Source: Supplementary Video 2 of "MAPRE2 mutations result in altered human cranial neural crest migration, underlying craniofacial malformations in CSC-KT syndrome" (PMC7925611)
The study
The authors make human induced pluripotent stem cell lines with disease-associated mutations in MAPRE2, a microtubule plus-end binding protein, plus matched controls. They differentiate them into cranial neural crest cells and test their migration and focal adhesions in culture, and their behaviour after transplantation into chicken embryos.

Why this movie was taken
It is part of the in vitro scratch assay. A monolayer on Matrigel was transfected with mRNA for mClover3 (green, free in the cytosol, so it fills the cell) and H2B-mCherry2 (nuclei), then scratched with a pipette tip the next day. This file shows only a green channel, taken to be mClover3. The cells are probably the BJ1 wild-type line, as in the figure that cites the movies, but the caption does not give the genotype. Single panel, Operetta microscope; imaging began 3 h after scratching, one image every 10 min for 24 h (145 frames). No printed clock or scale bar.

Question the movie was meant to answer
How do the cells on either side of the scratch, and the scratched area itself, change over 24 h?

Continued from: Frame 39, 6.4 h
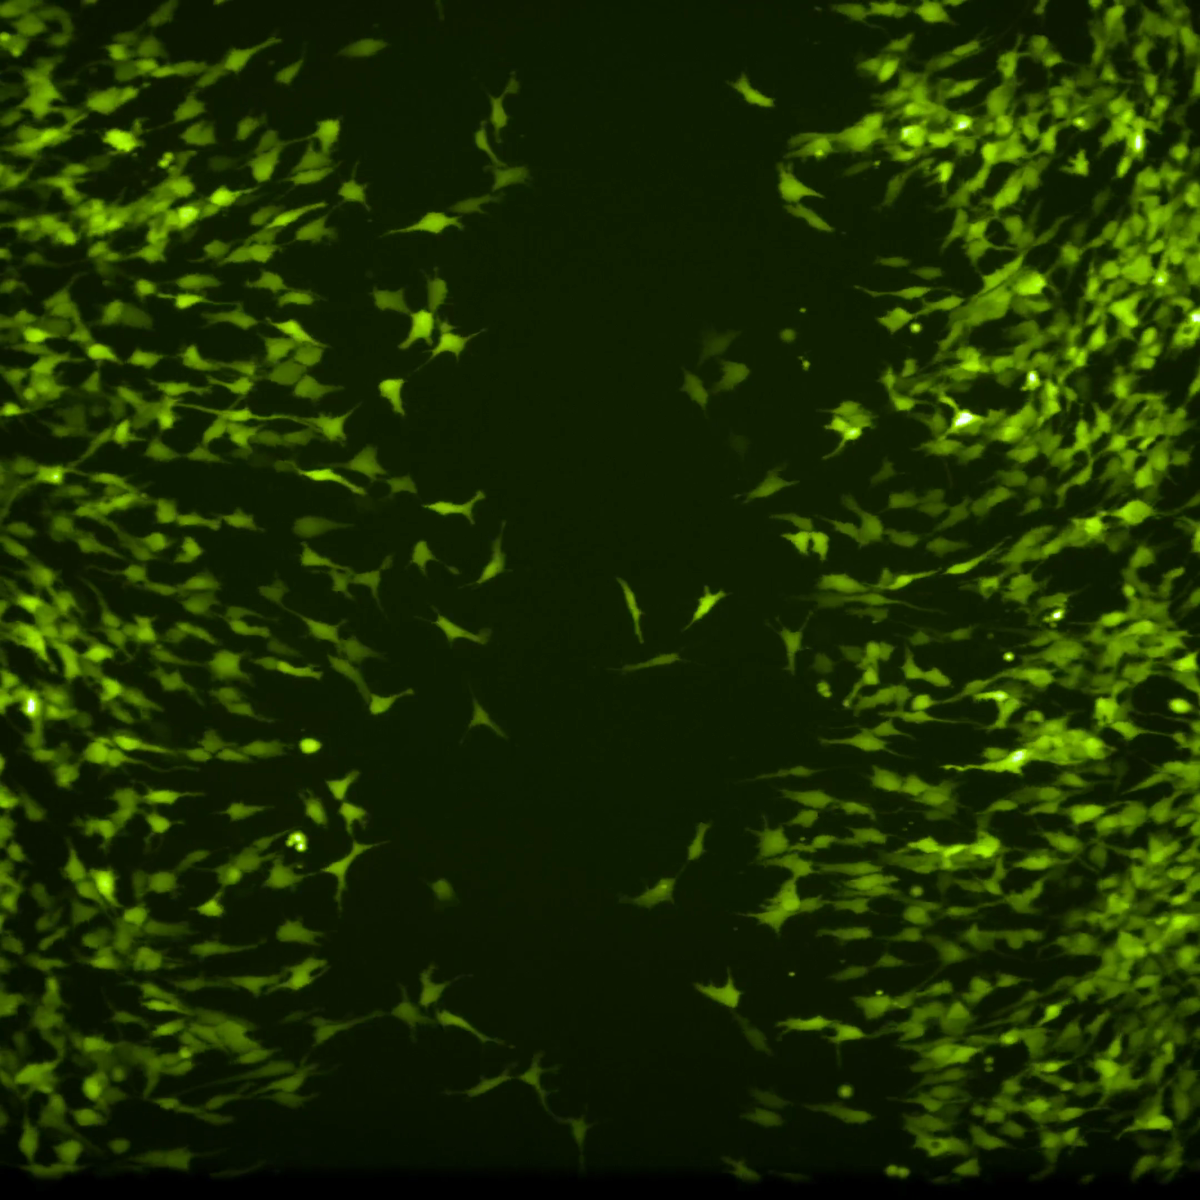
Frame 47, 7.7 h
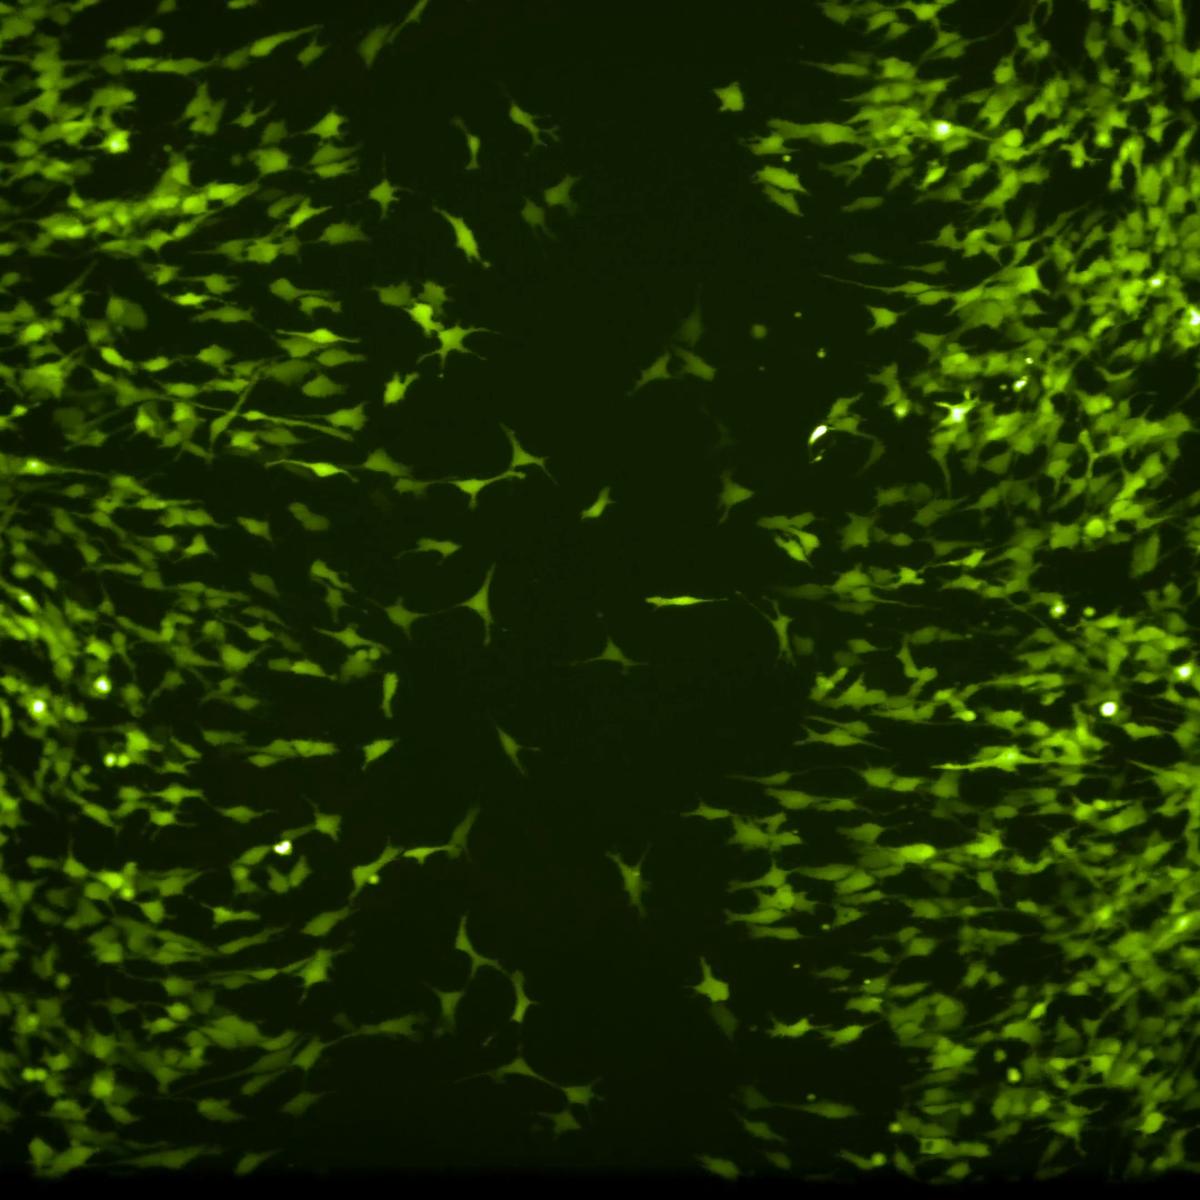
The left front has resumed its advance, and its leaders now either disperse or trail followers. The upper chain breaks up into separate cells, two of which move farther into the gap, so the earlier alignment was a temporary hold. Just below, the four-cell cluster stays joined and nearly in place, so contact outcome still varies.

Midway down this margin, two leaders meet at about 6.9 h. One edges less than half a cell length farther into the gap while its follower stays linked by thin processes, forming a loose chain back to the layer. Contact may suppress protrusion where they touch, leaving the leader's free side active while brief adhesion keeps the pair together; N-cadherin contacts do this in *Xenopus* neural crest (PMC2913244).

In mid-gap, the three spindles separate: one glides along the wound, while the bright one turns to point across it, again suggesting weak directional bias without neighbours.

The bright, lobed lower-left cell remains compact after more than an hour, while a cell beside it rounds by 7.2 h and has already spread into two by 7.7 h. The contrast favours death over division for the lobed cell.

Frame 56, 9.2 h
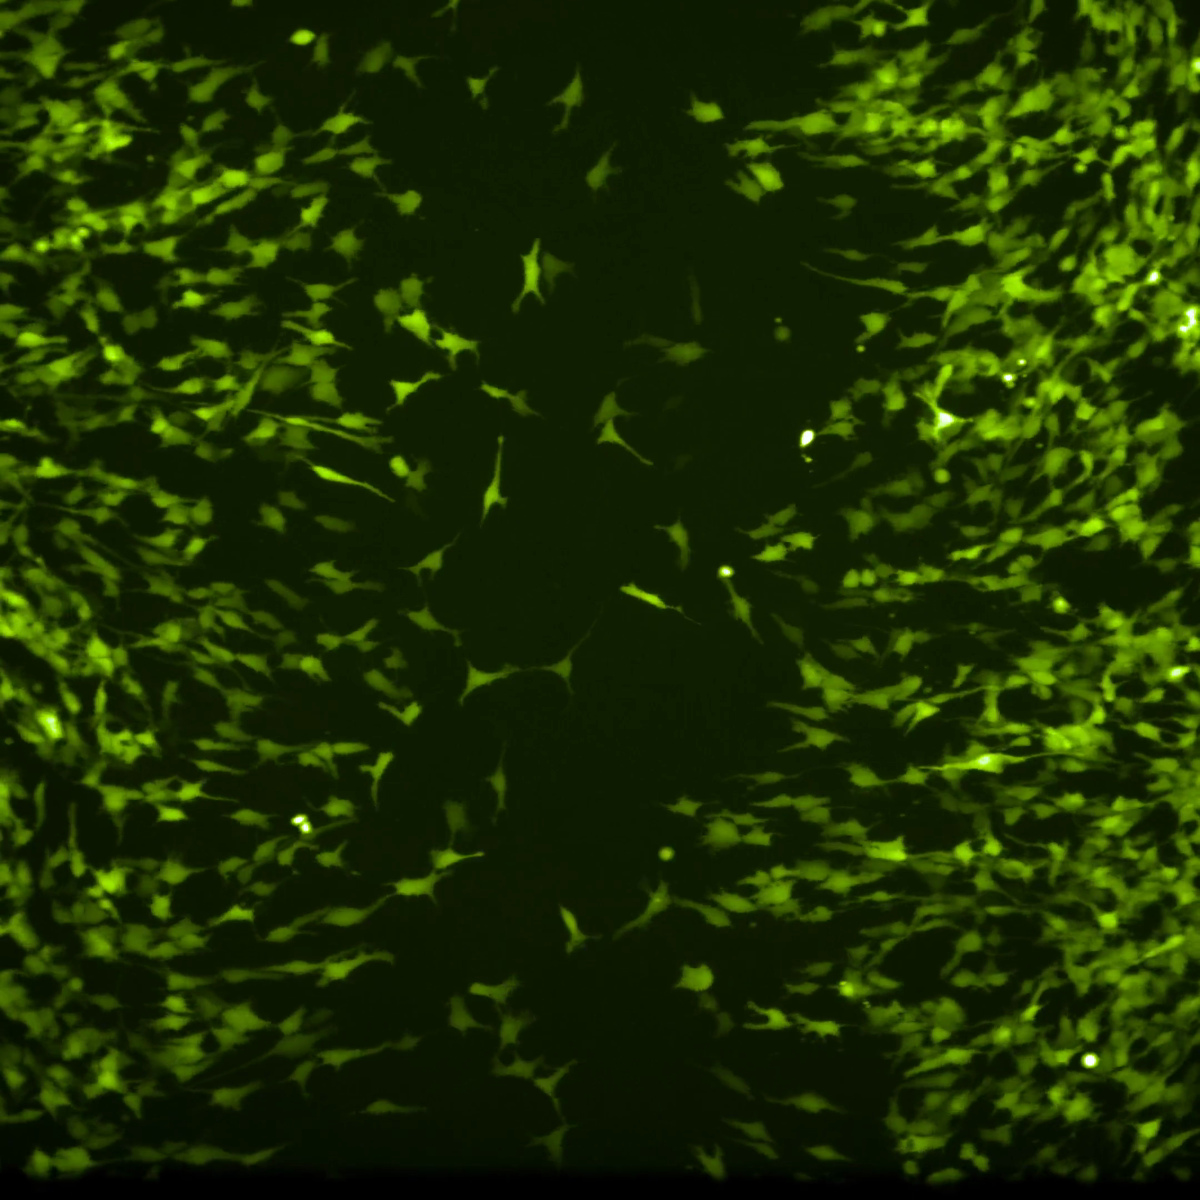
The scratch is now being colonised mostly by single explorers, while the packed layers behind them gain only modestly. Midway down the wound, a left-hand leader steers along the wound, and from about 8.9 h a thin process joins it to a lone mid-gap cell. That cell left the right margin earlier, so this is a first bridge between cells from the two sides. Lower down, an explorer leaves the left-hand group at about 8.1 h and crawls alone into mid-gap, while the cells it left gather into a new group.

Contacts keep rearranging. The dim mid-gap trio breaks up: one member meets a spindle moving up the wound, and another rounds and becomes a doublet by 8.6 h, so cells now divide inside the gap as well as at its edges. The two linked left leaders pull apart along the wound rather than across it. Yet the four-cell cluster has stayed joined for almost 3 h; adhesion or co-attraction probably offsets contact inhibition there.

Within the left layer, a cell becomes a round doublet by 8.6 h that is no longer evident at 9.1 h, consistent with division and re-spreading. The bright lobed cell remains compact beyond 3 h and now looks fragmented, strengthening the case for death.

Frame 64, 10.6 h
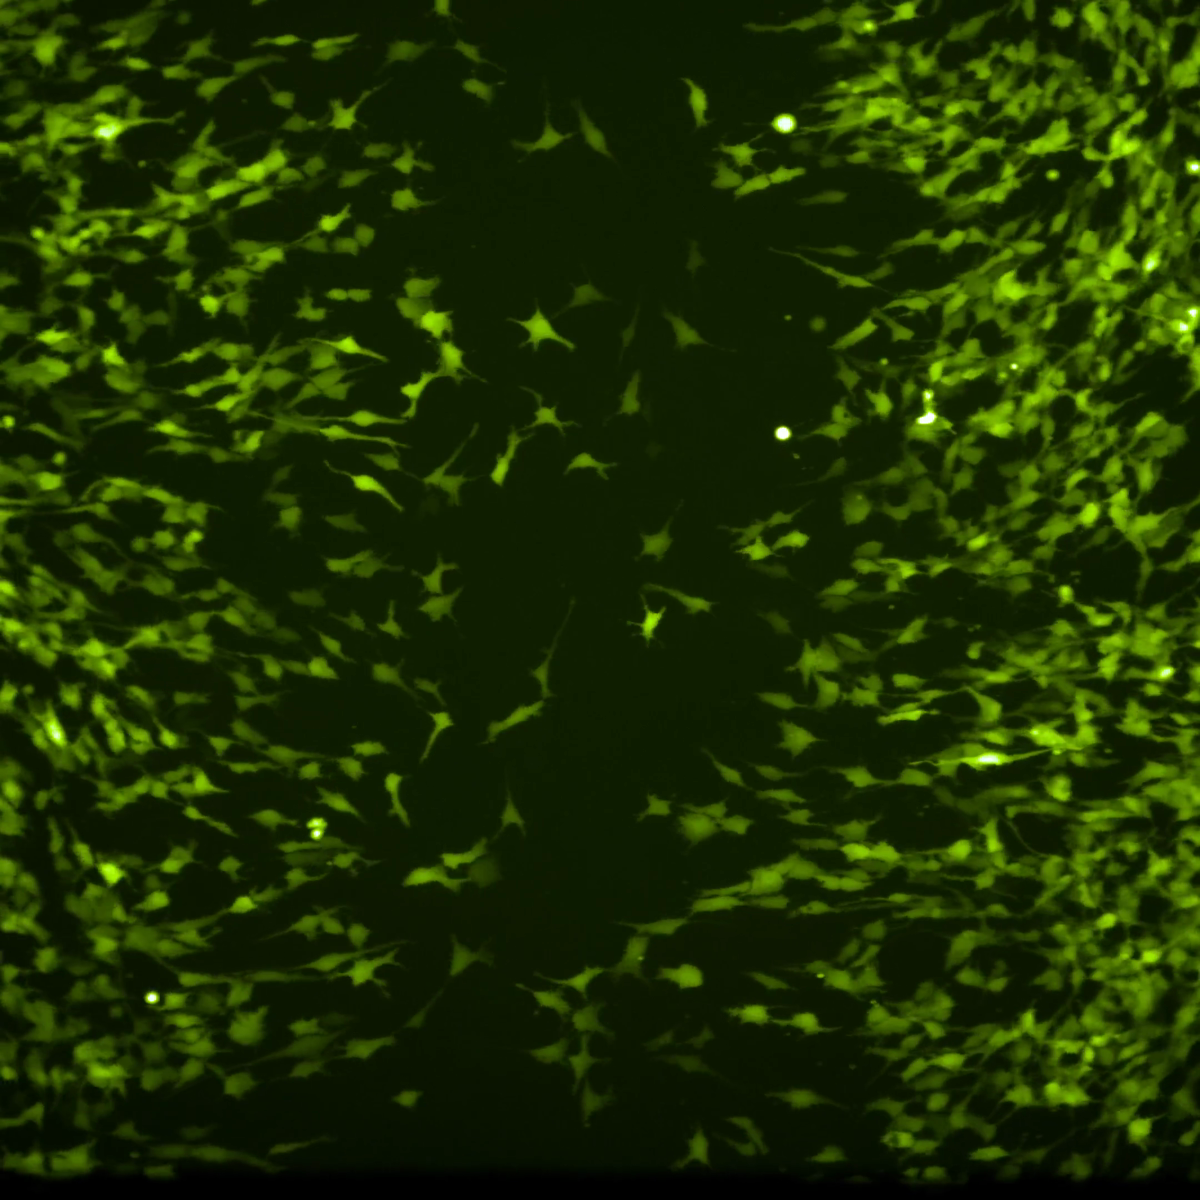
The neural crest cells have now spanned the lower wound: a right-hand stream meets the explorer that had crossed from the lower left and, through it, the other lower-left explorers by about 9.7 h. The link persists at 10.6 h. These cells keep contact without forming a continuous sheet, so the wound is crossed by chains while most of it stays open.

Elsewhere, contact has mixed effects. The stalled upper-left cluster recruits the leader below it by about 10.1 h, lengthening into a chain along the wound. The bright mid-gap spindle forks at about 9.6 h, before a neighbour touches it near 9.9 h, and then shortens; competing protrusions had thus probably begun to replace its single front before contact added to the stall. The mid-height bridge holds but advances little, whereas the former trio member and the spindle it met part by 10.2 h.

Division continues: three cells in the left layer form round doublets by 10.4–10.6 h. Two are already pairs of spreading daughters, supporting mitosis. A right-front cell has just rounded, perhaps entering mitosis.

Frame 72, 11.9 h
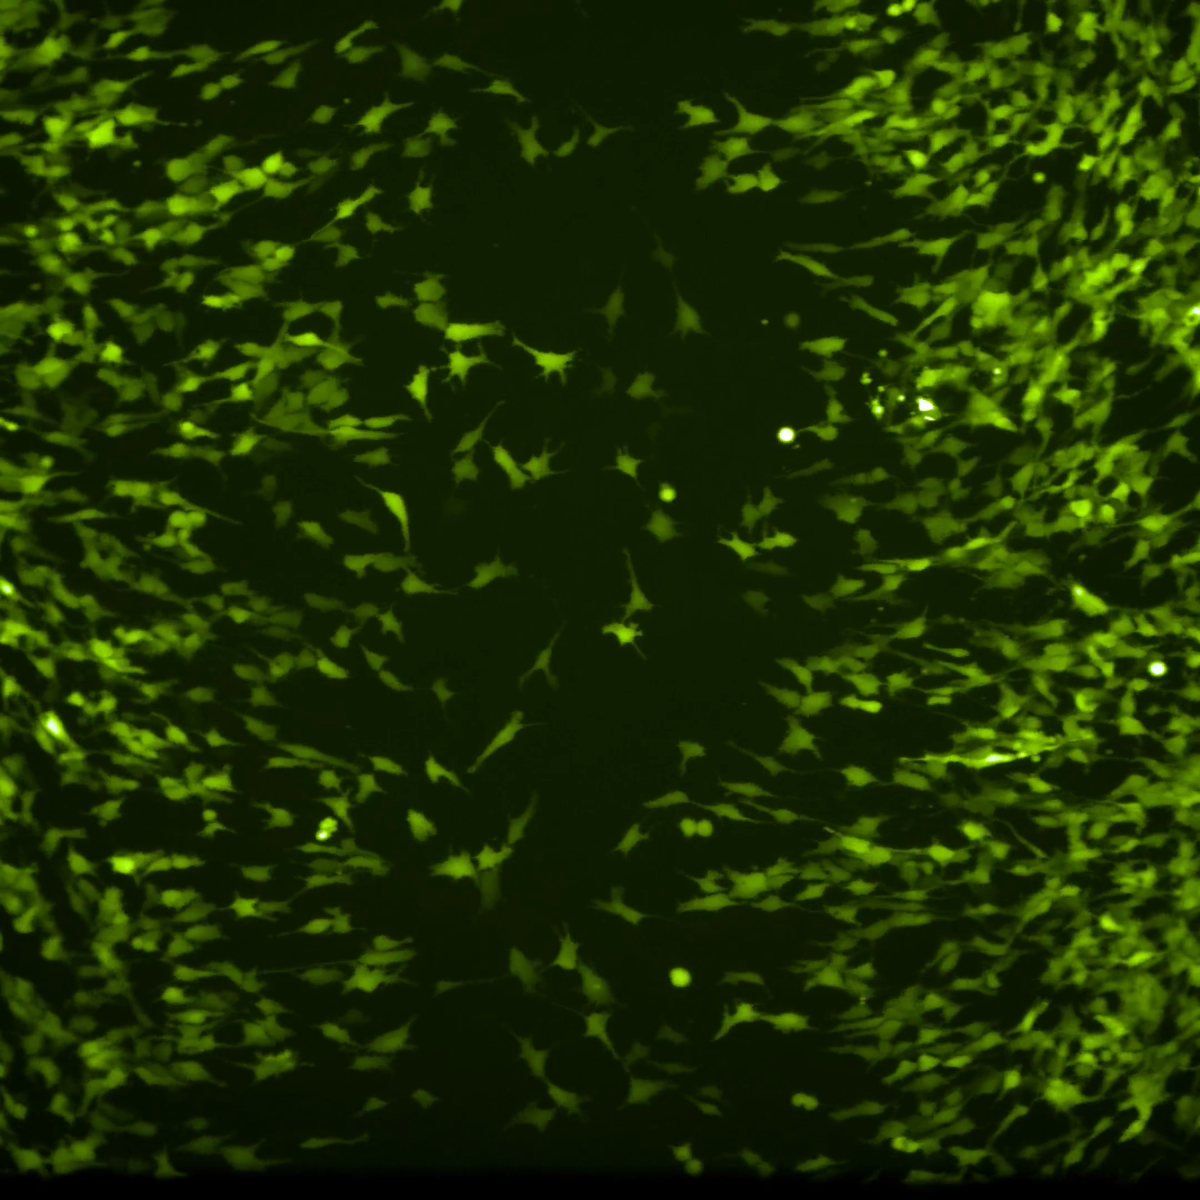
The neural crest cells keep populating the gap by dividing there as well as crawling in. An upper mid-gap explorer rounds by 11.1 h, is a doublet at 11.2 h and leaves three cells where there had been two. The newly rounded upper right-front cell also splits by 10.7 h and is soon replaced by spread cells, supporting mitosis. A left-edge cell rounds, divides and re-spreads between 11.2 and 11.7 h, so its migratory pause is brief. Ahead of the lower right margin, one cell has become a doublet by 11.9 h and another below it has just rounded.

The lower bridge has loosened: the right-hand tip cell detaches from its stream and the explorers spread into shorter strings, so that contact was transient. The bright mid-gap pair stays together yet shifts toward the left, showing that touching cells can still travel.

Within the right layer, a bright cell scatters into fragments, probably apoptosis. A bright round cell ahead of it never divides or re-spreads, favouring death or arrest.

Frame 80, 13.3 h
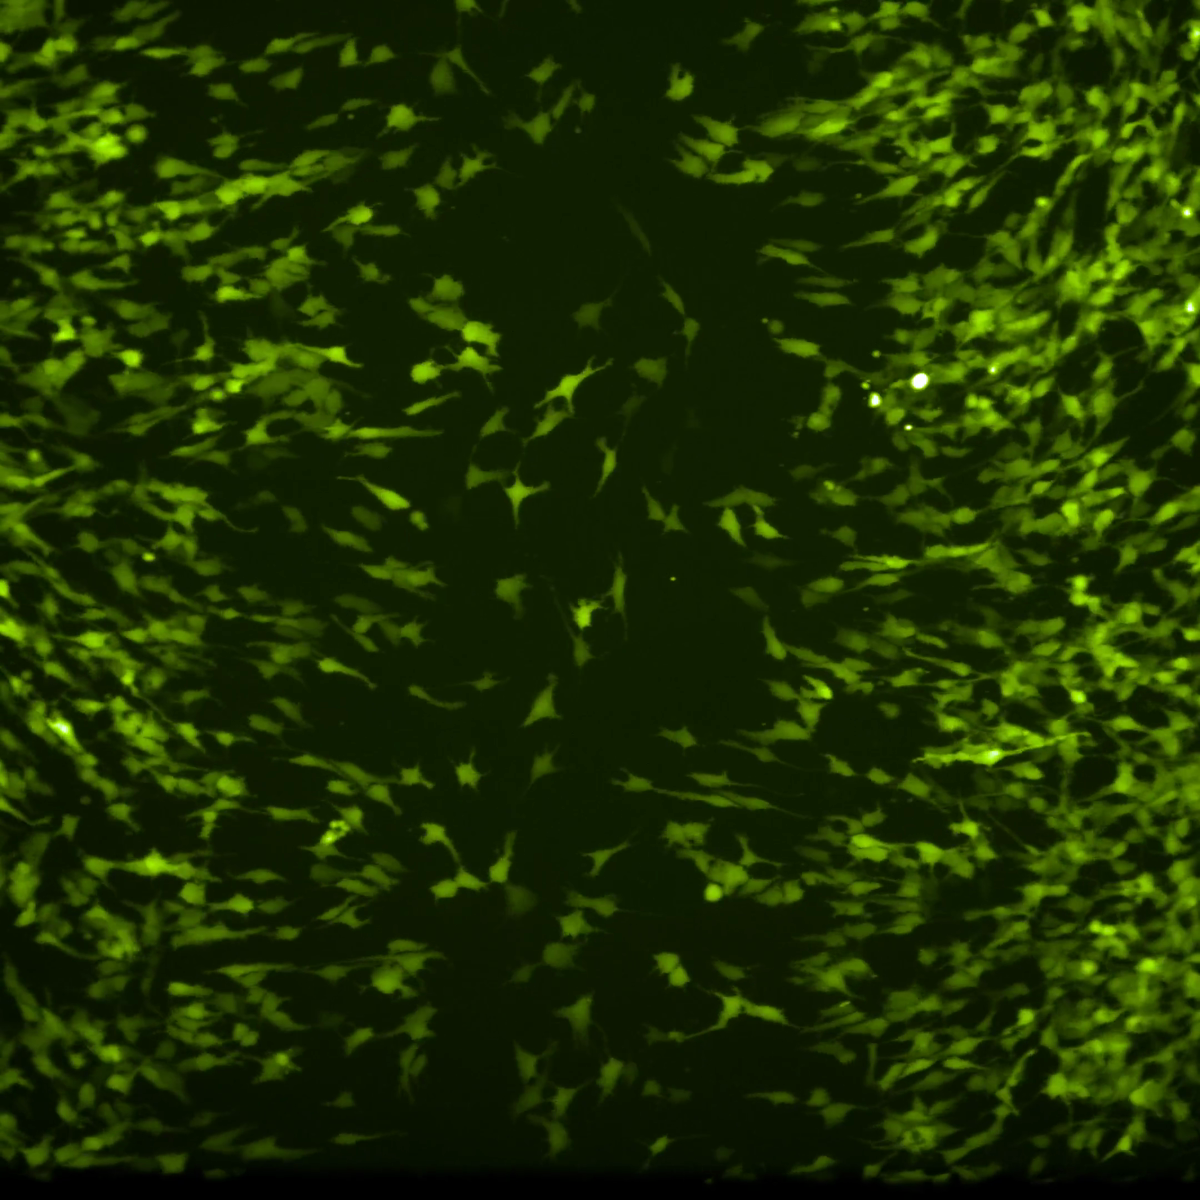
The neural crest cells now fill the gap more by spacing out and multiplying within it than by advancing their packed fronts, which barely move. The upper wound remains largely open.

The doublet ahead of the lower right margin gives way to spread cells, and the round cell below it becomes a doublet at 12.3 h and re-spreads by about 12.6 h. On the right side of mid-gap, another explorer contracts, is a doublet at 12.9 h and is two spread cells by 13.1 h. Inside the right layer, a round cell becomes a doublet by 12.1 h and is no longer distinct by 12.4 h. In all of these, rounding suspends crawling only briefly.

Contact still redirects cells. Midway along the right front, two touching cells part by 13.1 h and turn roughly parallel to the wound, consistent with contact inhibition. The bright mid-gap cell keeps drifting left and now contacts a cell below, while explorers above form a loose string along the wound.

The persistently round cell ahead of the right margin vanishes by 12.1 h, probably detaching after death. The apoptotic fragments nearby dwindle around one bright body; neighbours may be engulfing some, but detachment could also explain the loss.

